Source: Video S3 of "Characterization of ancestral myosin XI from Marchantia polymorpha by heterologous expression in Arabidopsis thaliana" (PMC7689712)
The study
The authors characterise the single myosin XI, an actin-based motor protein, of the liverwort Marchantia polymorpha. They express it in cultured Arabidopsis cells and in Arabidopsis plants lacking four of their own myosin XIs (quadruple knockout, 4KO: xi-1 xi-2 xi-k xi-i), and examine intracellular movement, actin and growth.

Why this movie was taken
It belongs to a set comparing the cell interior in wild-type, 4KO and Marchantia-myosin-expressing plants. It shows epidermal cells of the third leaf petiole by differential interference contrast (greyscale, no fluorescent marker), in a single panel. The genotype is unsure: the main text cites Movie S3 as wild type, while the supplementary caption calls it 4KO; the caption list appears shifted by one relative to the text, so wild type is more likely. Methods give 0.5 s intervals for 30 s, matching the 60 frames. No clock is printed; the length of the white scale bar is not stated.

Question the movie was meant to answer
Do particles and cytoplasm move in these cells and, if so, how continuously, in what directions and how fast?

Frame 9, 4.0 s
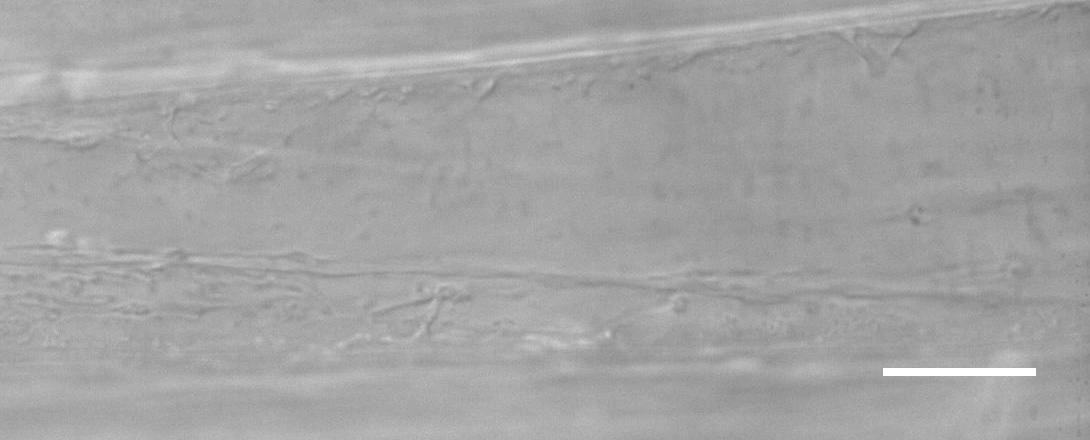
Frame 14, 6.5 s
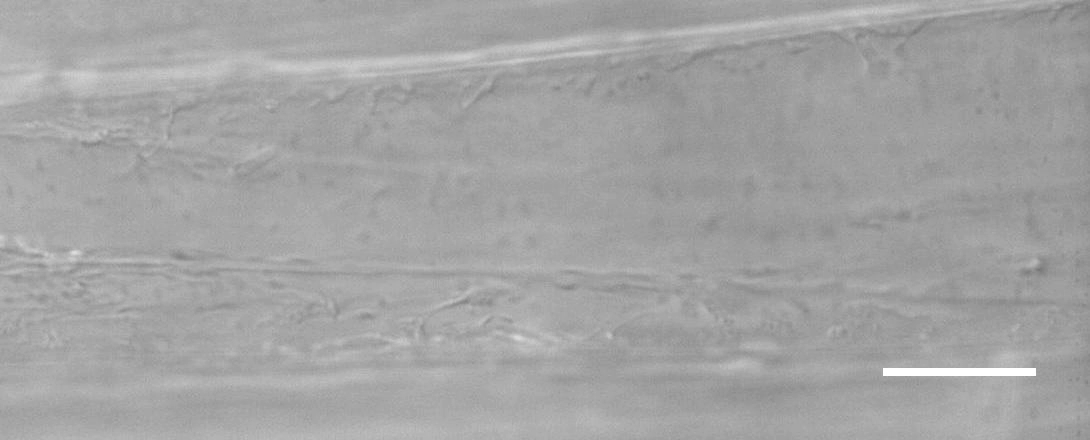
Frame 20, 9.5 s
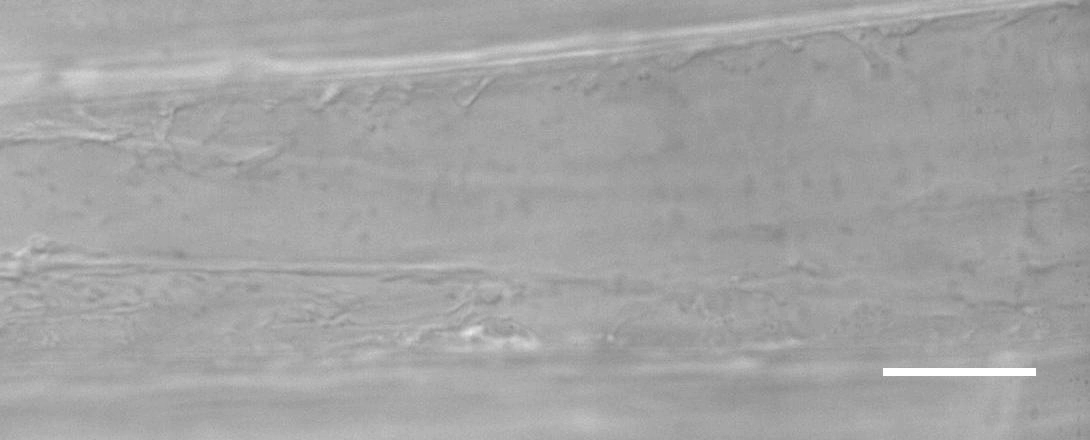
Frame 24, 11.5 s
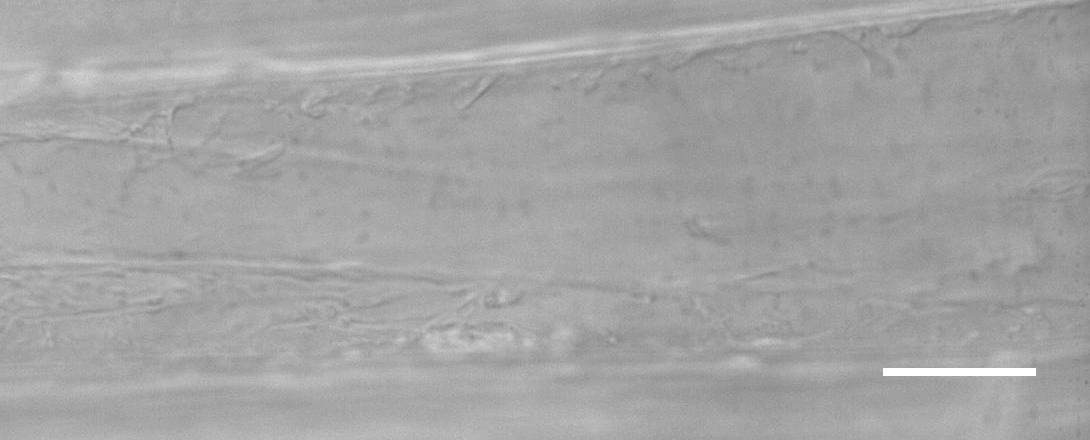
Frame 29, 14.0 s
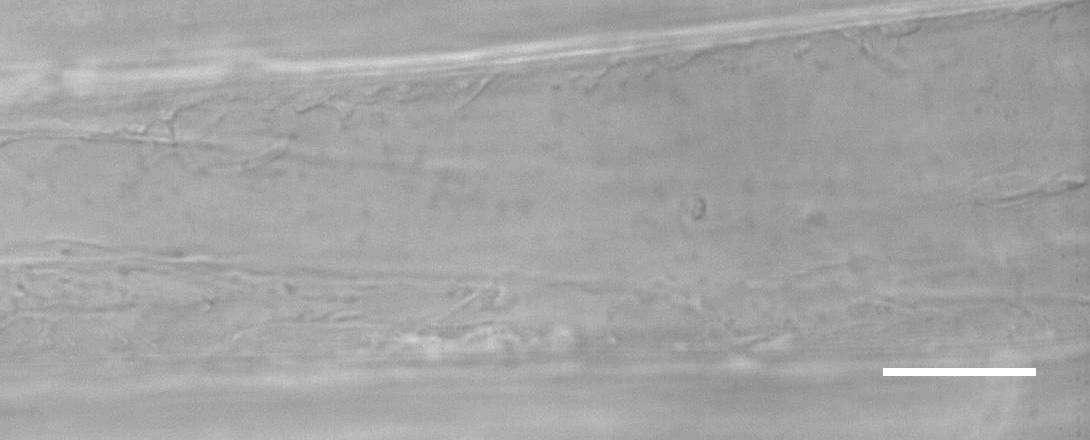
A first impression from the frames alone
Loads are drawn out when they travel and round up when they stall. Frames: the first load is a long streak while moving (9.5 s), then becomes a compact upright body when its front stops (12.5-15 s). The second stretches (16-18.5 s), then bunches into a looped mass (20-25 s). A smaller third rounds up as it slows. Inference: the loads behave like elastic membrane-actin aggregates stretched by motors pulling mainly at the front, which gather when the front motors let go. This shape-speed link could report motor engagement without a label. The first two stall about one scale bar apart, so a single fixed obstacle does not explain both.

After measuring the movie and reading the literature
Moving cell clumps bunch from behind
In a streaming plant cell, two long strings of cell material bunched up where their front ends stopped, and in both the rear kept arriving at undiminished speed for about two seconds, which looks more like a queue or a turn in the track than an elastic load recoiling.

No label shows actin, ER or motors here, so cause is inferred; the evidence is three loads in one wild-type cell.

Petiole epidermal cells stream because myosin XI carries membranes along actin. The first reader saw loads drawn out while travelling and compact when stalled, and proposed elastic masses that gather when front motors let go.

Two of three loads behave as described. Load 1 shortens from 5.0-5.8 to about 2.5 um. Load 2 goes from 10.8 to about 3.5 um, although its longest state spans two bodies. Load 3 does not: it is round while moving at 1.2 um/s and longer again when nearly stopped. Load 1's earlier compact stage cannot be linked securely to its streak.

Simple recoil predicts that the rear slows from the moment the front lets go. In two of two scorable loads it does not. Patch matching gives load 1's rear 29 px/s before front arrest and 31-32 after; load 2's rear gives 24-26 before and 23-30 for the next 2.5 s, then about 7 on closing up. An earlier claim that load 2's rear sped up came from hand-moved windows and is withdrawn. Fixed-window edges confirm load 1's rear at four of four thresholds, but its front at only one, and they fail for load 2. The shortening is the rear catching up.

Pile-up and turning are not separated. Load 1's body moves across the strand at 0.6 um/s and sharpens, so a tail following its front round a corner, partly in depth, fits as well. A particle stopped at load 1's site beforehand, and a small body slowed at load 2's. A wider count also favours these sites, 7 of 28 bins against 5 of 100, but it includes the loads and was made afterwards.

Two results favour some coupling: load 2's trailing blob jumps from 12 to 42 px/s before front arrest, and within load 1 shape and speed correlate at 0.45. Each is one load. Across tracks the link is absent here (-0.05) and near zero in three sibling movies, one of them almost motionless. The tracker caught load 3 and late load 2 but mostly missed load 1, so a link limited to large loads could be missed.

The paper passages and figures read give velocity, not load shape. The nearest paper opened shows mitochondria turning along curved actin bundles in root hairs. What remains new is small: front and rear speeds of two bunching loads. Shape is not shown to report motor engagement.

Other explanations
(1) Elastic load pulled mainly at the front, recoiling on release (about 10%). For: load 2's blob moves at 12, then 42, then 25 px/s, the jump coming before front arrest, as a tightening tether might; load 1's shape-speed rho is 0.45. Against: simple recoil predicts a rear decaying from release; 2 of 2 rears do not. A stretched load with its own rear drive is not excluded.
(2) Out-of-plane turn as the main cause (about 20%). For: load 1 sharpens at the stop and later fades, and the compact area can be smaller (down to 850 px). Steady rear speed fits this equally well. Against: height grows and most compact frames keep similar area; defocus biases the streak's area.
(3) Mixed identity, separate bodies joining (part of load 2's maximum length, likely load 1's early part).
(4) Drift or frame error (under 3%): a check.

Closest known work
Nearest: PMC3953408 (opened at passages): mitochondria turn round along circular actin bundles in Arabidopsis root hairs. Same: the track redirects cargo. Different: single mitochondria, labelled actin, another cell type, no load length. PMC13680970 (opened at passages): organelles can move independently and ER speed varies along the network; no load-shape result in passages read. PMC4033215 (opened at passages): class XI myosins and ER tubule growth and retraction; no streaming masses. PMC4591342 (opened at passages): myosin-powered compartment and streaming; no load-shape result in passages read. PMC7689712 (opened): same movie; velocity, and a remark for cultured cells that motor-actin interaction may sustain strand-like cargo. Left as new: only the separate front and rear speeds of two bunching loads in one cell. Seven searches found no such measurement, which is not proof of absence.

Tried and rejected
Drift, brightness and repeated frames. General shape-speed link in four movies, not found (partial positive control). Load 2's front bundle alone gave unstable length, 44-122 px, so whether it stretches by itself is unknown. Hand-moved windows could have imposed edge speeds: rechecked with fixed windows (load 1's rear holds, its front fit and load 2 do not) and patch matching (both rears hold). The claim that load 2's rear sped up is withdrawn. Site control not independent.

